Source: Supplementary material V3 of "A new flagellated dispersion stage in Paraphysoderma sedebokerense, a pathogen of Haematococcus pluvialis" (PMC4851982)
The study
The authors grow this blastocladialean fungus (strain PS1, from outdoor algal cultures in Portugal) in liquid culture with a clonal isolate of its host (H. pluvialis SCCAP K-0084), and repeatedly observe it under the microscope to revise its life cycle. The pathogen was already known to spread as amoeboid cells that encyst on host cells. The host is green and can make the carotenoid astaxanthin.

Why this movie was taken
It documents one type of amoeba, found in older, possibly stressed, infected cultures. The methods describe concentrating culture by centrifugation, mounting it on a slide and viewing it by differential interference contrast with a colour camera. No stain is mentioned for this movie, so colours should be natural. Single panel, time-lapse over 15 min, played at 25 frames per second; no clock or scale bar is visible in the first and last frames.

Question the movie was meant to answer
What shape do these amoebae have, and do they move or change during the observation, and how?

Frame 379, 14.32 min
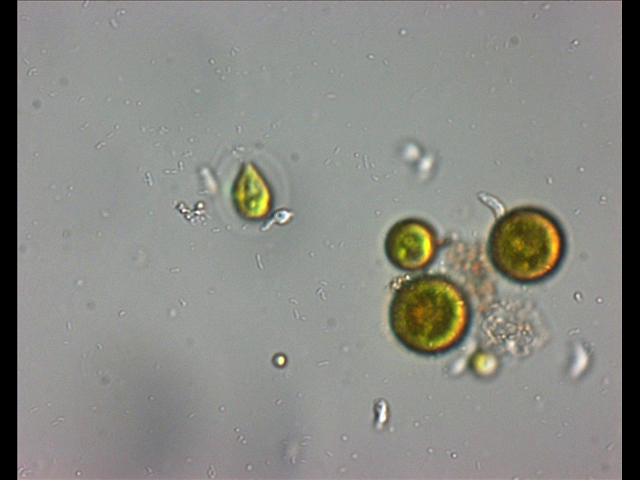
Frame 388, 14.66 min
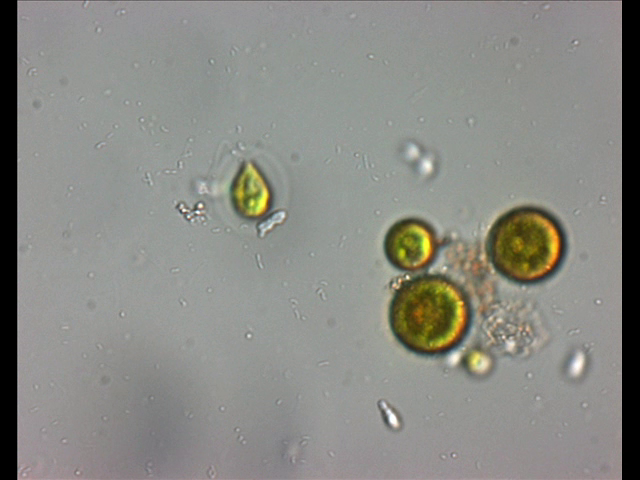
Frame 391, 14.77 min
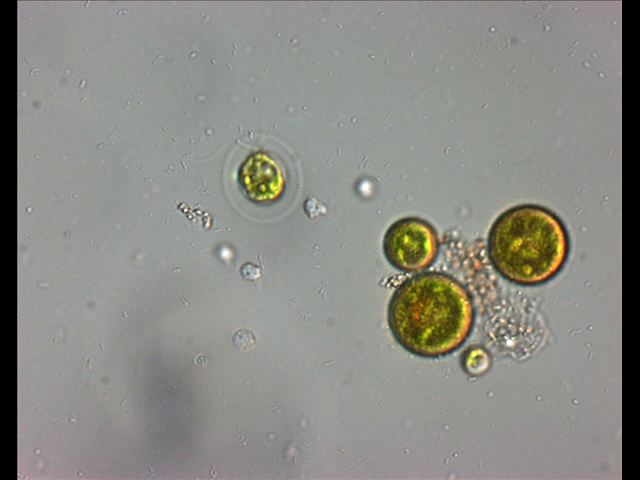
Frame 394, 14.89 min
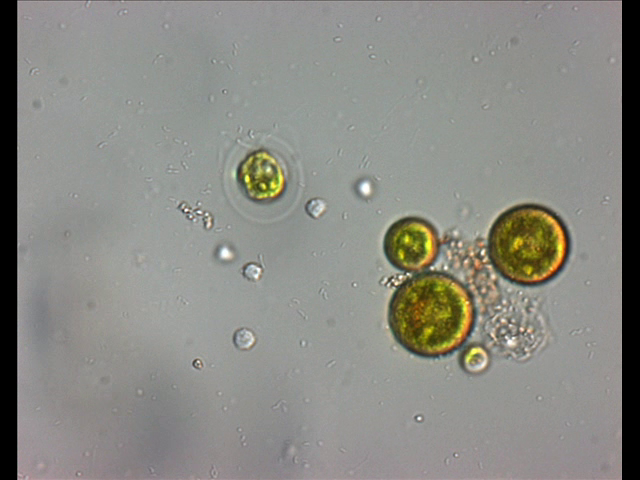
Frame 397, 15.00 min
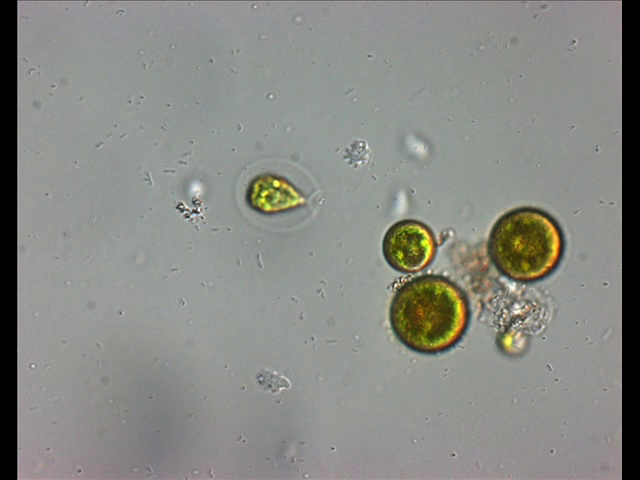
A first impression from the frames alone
Amoebae and flagellate are both rounded after the same recording gap, suggesting one shared trigger. At 14.66 min the amoebae are still elongated or angular and the flagellate is pear-shaped. In the next new image the flagellate is nearly round and most free bodies are compact. By 14.89 min five smooth, round bodies are visible, three in focus and two blurred, and no crawling rod remains. Encystment on a host would be expected to occur cell by cell and in contact with a host, but these bodies lie free. Parasite and host rounding together points to a common cause, such as drying, osmotic change, oxygen loss or light dose, or to a very long gap. Whether these are the same cells is inferred, not seen.

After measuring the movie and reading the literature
Amoebae and alga rounded after unrecorded gap
After a jump in one recording, all five free bodies then in view are compact or round and the one nearby swimming alga has lost its pear point; the paper already pictures the amoebae rounding, and the images cannot show that both happened at one moment or from one cause.

What cannot be tested comes first. The images between 390 and 391 do not exist in this file, no wall stain was used, and there is no dark or sealed control slide. Cause is therefore untested, and so is the identity of the cells across the gap.

What is seen is real. Colourless amoebae crawl as rods or lobed cells, and one flagellated alga sits as a pear in a clear envelope. After the jump the alga measures 1.22 then 1.20 in length/width, against 1.47 just before. At 394, 5 of 5 free bodies are compact, 4 of 5 nearly circular, though 2 of the 5 are blurred. Flagella still leave the top of the envelope, so the alga is not simply end-on.

Rounding at one moment is not shown. Fig. 3j-l shows this very field at 0, 2 and 20 min. Panel k resembles frames of about 178-188, and panel l the image at 394. With even spacing, the recording before the jump would last about four minutes and the gap about fifteen; this is inferred, and the movie caption says 15 min in all. The one amoeba I tracked had already shortened from about 3.5 to 1.2-1.8 before the gap. One of three in-focus bodies is still lobed at 391 and round at 394. These are one cell each, and staggered responses to a single trigger would look the same.

Several measurements weaken my reading. The alga's slow rounding before the gap (rho -0.80) is largely tied to focus drift; with focus removed, the association is about -0.40. About seven free bodies at 388 become five at 394, so some left or some are new. All three host outlines widen by about 4-6% at the gap, which suits flattening or swelling, but a different focal plane would do the same and the envelope does not clearly enlarge.

The paper already reports that these elongate amoebae encyst off the host after about 20 min and marks three round bodies in Fig. 3l. It says nothing of the alga's shape, visible in the same panel. Figs. 1 and 2 do not show this experiment. Later work saw propagules round without a host, form no wall and disintegrate, so 'encysted' is unproven here. Pear and round forms of Haematococcus are ordinary. What remains is a small caution: the rounding was not filmed, and one alga changed in the same unseen interval.

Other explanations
1. One shared slide trigger (drying, flattening, osmotic, oxygen, light dose): about 0.2. For: same interval; 3 of 3 host outlines widen at the gap. Against: host widening may be focus alone, since pre-gap widening tracks time (rho 0.82) and time tracks defocus; envelope does not enlarge; amoebae not in step. Untested, not excluded.
2. Different amoebae at 394 from those at 388: about 0.15. For: about 7 bodies become 5, and none lies where the lower and right-hand bodies were. Against: one lobed body at 391 lies near the flagellate, where one lay at 388; authors treat them as one population.
These two may both be partly true, so the probabilities need not sum to one.
3. Final images belong before frame 1: under 0.03. Against: host crop at 391 matches 388 (0.52) better than frame 1 (0.39); the small yellow cell is at x about 473 at 388, 475 at 391 and 472 at 394, against 507 at frame 1; Fig. 3l says 20 min.
4. Flagellate merely turned: about 0.1 for a pure turn. Against: flagella leave at the top in side view and length falls only to 48-49 px from 51. A partial tilt remains possible.
5. Amoebae dying rather than encysting: open; no wall stain. Propagules elsewhere rounded without a wall and later disintegrated.

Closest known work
Nearest: PMC4851982 (opened; source). Same field, same round bodies at 20 min. Left as new: only the unremarked rounding of one flagellate in that panel, and that rounding itself was not filmed.
PMC6446968 (opened, passages and one long section): isolated propagules became round spores in algal supernatant or fresh medium without a host, no cyst wall seen, later disintegrating. Differs: flasks, scored at 11 and 30 h.
PMC7912770 (opened, passages): swarmers fully round 30 min after inoculation on the host. Differs: attached.
PMC4164365 (opened, passages): pear-shaped motile Haematococcus in a gelatinous matrix, spherical palmella, walls after 24 h high light. Differs: slower, no parasite.

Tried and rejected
Pre-gap flagellate rounding as independent evidence: demoted, because it is mostly confounded with defocus. Host diameter as a drying gauge: not accepted, for the same reason. File reordering for 391-396: rejected. Automatic detection of all bodies picked up bacteria; seeded masks failed for merged or faint bodies at 391. First envelope fit saturated, redone in a check, where fits at 391 ranged 34-37 px. Searches for host-free encystment triggers and for slide rounding of Haematococcus gave no closer match.

